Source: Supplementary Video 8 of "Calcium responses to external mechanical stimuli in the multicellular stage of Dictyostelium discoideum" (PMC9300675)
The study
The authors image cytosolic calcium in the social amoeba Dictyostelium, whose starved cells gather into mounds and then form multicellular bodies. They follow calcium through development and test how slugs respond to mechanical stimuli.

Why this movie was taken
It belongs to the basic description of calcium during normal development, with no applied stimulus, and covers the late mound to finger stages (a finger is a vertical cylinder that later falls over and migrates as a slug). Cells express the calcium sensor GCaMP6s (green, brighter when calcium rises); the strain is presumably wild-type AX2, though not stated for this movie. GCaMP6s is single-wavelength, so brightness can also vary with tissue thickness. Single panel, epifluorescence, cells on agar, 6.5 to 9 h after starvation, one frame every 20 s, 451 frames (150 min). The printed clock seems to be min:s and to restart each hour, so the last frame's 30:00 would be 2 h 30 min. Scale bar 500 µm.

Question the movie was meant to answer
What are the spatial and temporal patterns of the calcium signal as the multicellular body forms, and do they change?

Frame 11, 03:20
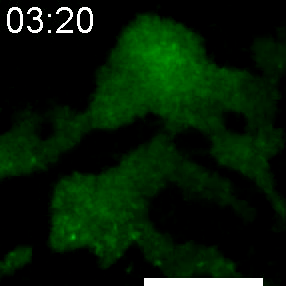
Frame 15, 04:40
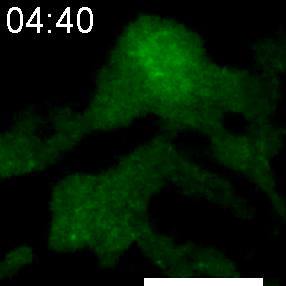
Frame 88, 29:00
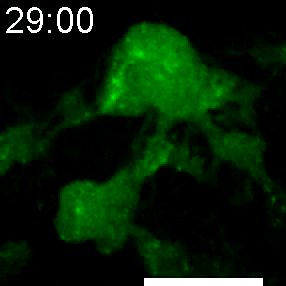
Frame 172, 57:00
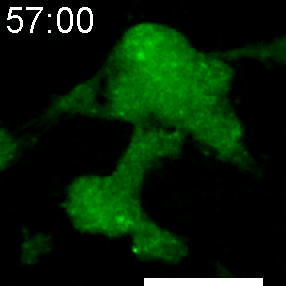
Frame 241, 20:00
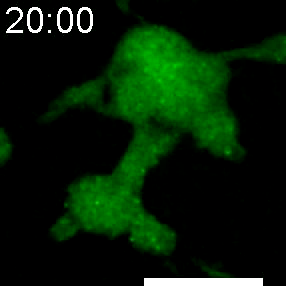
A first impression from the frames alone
The two masses go from colliding waves, to one pacing the other, to firing together while the bridge wave arrives too late. Seen: fronts meet and vanish at the junction near 19:00 and 24:30. From about 28 to 48 min bridge waves sweep on into the lower mass. By 1 h 13-20 min the lower mass fires with the crown or about 20 s before it, and the bridge band arrives after it has fired and does not re-excite it. Inference: two oscillators of similar period change their phase relation or are entrained by something other than the visible bridge wave, such as diffusing cAMP or an earlier history of entrainment. Visible conduction cannot explain the late synchrony.

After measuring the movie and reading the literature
Linked slime-mould mounds flash nearly together before going quiet
In one pair of slime-mould cell masses joined by a bridge, calcium waves first collided, then swept from the bridge into the lower mass, and in 5 of the last 6 counted cycles both masses flashed within 30 seconds of each other while the bridge lit up more than a minute after the upper mass; what links their timing is untested, and chance is not excluded.

The sequence of events is largely there; its cause cannot be settled from this film. The tests that would settle it (blocking the bridge, imaging cAMP, faster frames, a second pair) are not available. Everything below rests on one pair.

A kymograph from crown through bridge to lower mass shows two sources early on: fronts meet and vanish near the junction at about frames 57 and 73. Then five bands pass along the bridge; three can be followed clearly across the lower mass at about 70 um/min. Only two of the five come from the crown. Two start in the bridge and spread both ways, and one appears at its top alongside the crown front. The crown is therefore not a steady pacemaker for the lower mass.

From frame 204 the lower mass fires 79, -9, 5, 28, 23 and 22 s from the crown, and the bridge 78-137 s after the crown. The bridge fires after the lower mass in five of five cycles, and its averaged signal shows no transient beforehand. Same-cycle conduction along the visible bridge is thus an unlikely trigger.

Several measurements pull the other way. Near-synchrony already appears at frames 160-187, then slips when the crown skips a beat. Small lags also occur at frames 46-85. One lower-mass patch fires again just after the bridge, at frame 243. Cycle intervals are uncorrelated (r=-0.07). Independent oscillators match the five tight lags in 0.6-1.7% of simulations, but match the spread of all six in 10-31%. The previous bridge wave predicts lower-mass firing about as well as the crown does (21 v 17 s error), so delayed conduction survives.

Movies 2, 3 and 5 belong to the same recording. They supply no independent repeat, but movie 3 shows other aggregates firing at other times, so flicker or a field-wide cue is not supported. Two satellites follow the crown in five of six cycles each, one across a dark gap. That hints at local diffusive coupling, which the agar would allow.

Weak coupling is the best account (45%), with delayed bridge drive (25%) and chance (25%) close behind. The paper shows the pair in Fig. 1f but plots one box in the upper mass only. PMC6478855 already mentions waves that interact and sometimes synchronise when slugs collide. What remains new is a per-cycle description of one bridged mound pair: a modest case.

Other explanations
1) Drive by the PREVIOUS bridge wave. For: lower mass follows the preceding bridge band by 191, 218, 238, 220, 201 s. Leave-one-out error in predicting lower-mass firing: same-cycle crown 17 s, previous bridge 21 s, previous crown 20 s, previous lower firing 35 s, so the first three are not separable with 5 cycles. Against: no visible front fills the wait; onset is at the lower right, not the bridge end, in most events. About 25%. It means visible conduction is ruled out only within the same cycle.
2) Chance between near-equal periods. For: the 10-31% simulation figures, small lags at f46-85, uncorrelated intervals. Against: 0.6-1.7% for the five tight cycles; 1 of 130 shifts. About 25%.
3) Dim or fast front through the bridge first. Averaged bridge flat before firing, but 20 s sampling. About 5%.
4) Illumination or field-wide cue: not supported, neighbours fire at other times. Under 1%.

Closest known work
Nearest, passages opened: PMC6478855. cAMP waves in mounds and slugs; when migrating slugs collide 'the waves appear to interact and sometimes synchronise', left for later work; injected cAMP entrains optical waves. Same: wave interaction and occasional synchrony between touching bodies. Left as new: per-cycle calcium timing in one bridged mound pair, with the bridge firing after both masses.
PMC6345914, passages opened: cAMP periods and their fading as slugs form; no inter-mound phase in what I read.
PMC6408547, abstract only: centre frequency depends on density, which fits separate pacemakers.
PMC11829771 and PMC9010850, abstracts only: frequency control and general entrainment.

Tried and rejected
Field-wide driver: not supported. Hidden front: no averaged transient. Interval correlation as proof of entrainment: r=-0.07. Prediction contest between crown and previous bridge: inconclusive. Rayleigh p values not relied on. First onset estimate was contaminated by pixels outside tissue, redone with a mask; one of five onsets (f233) is still doubtful. iplA- activity contrast failed its own positive control. Movie 3 phases: 120 s sampling too coarse.

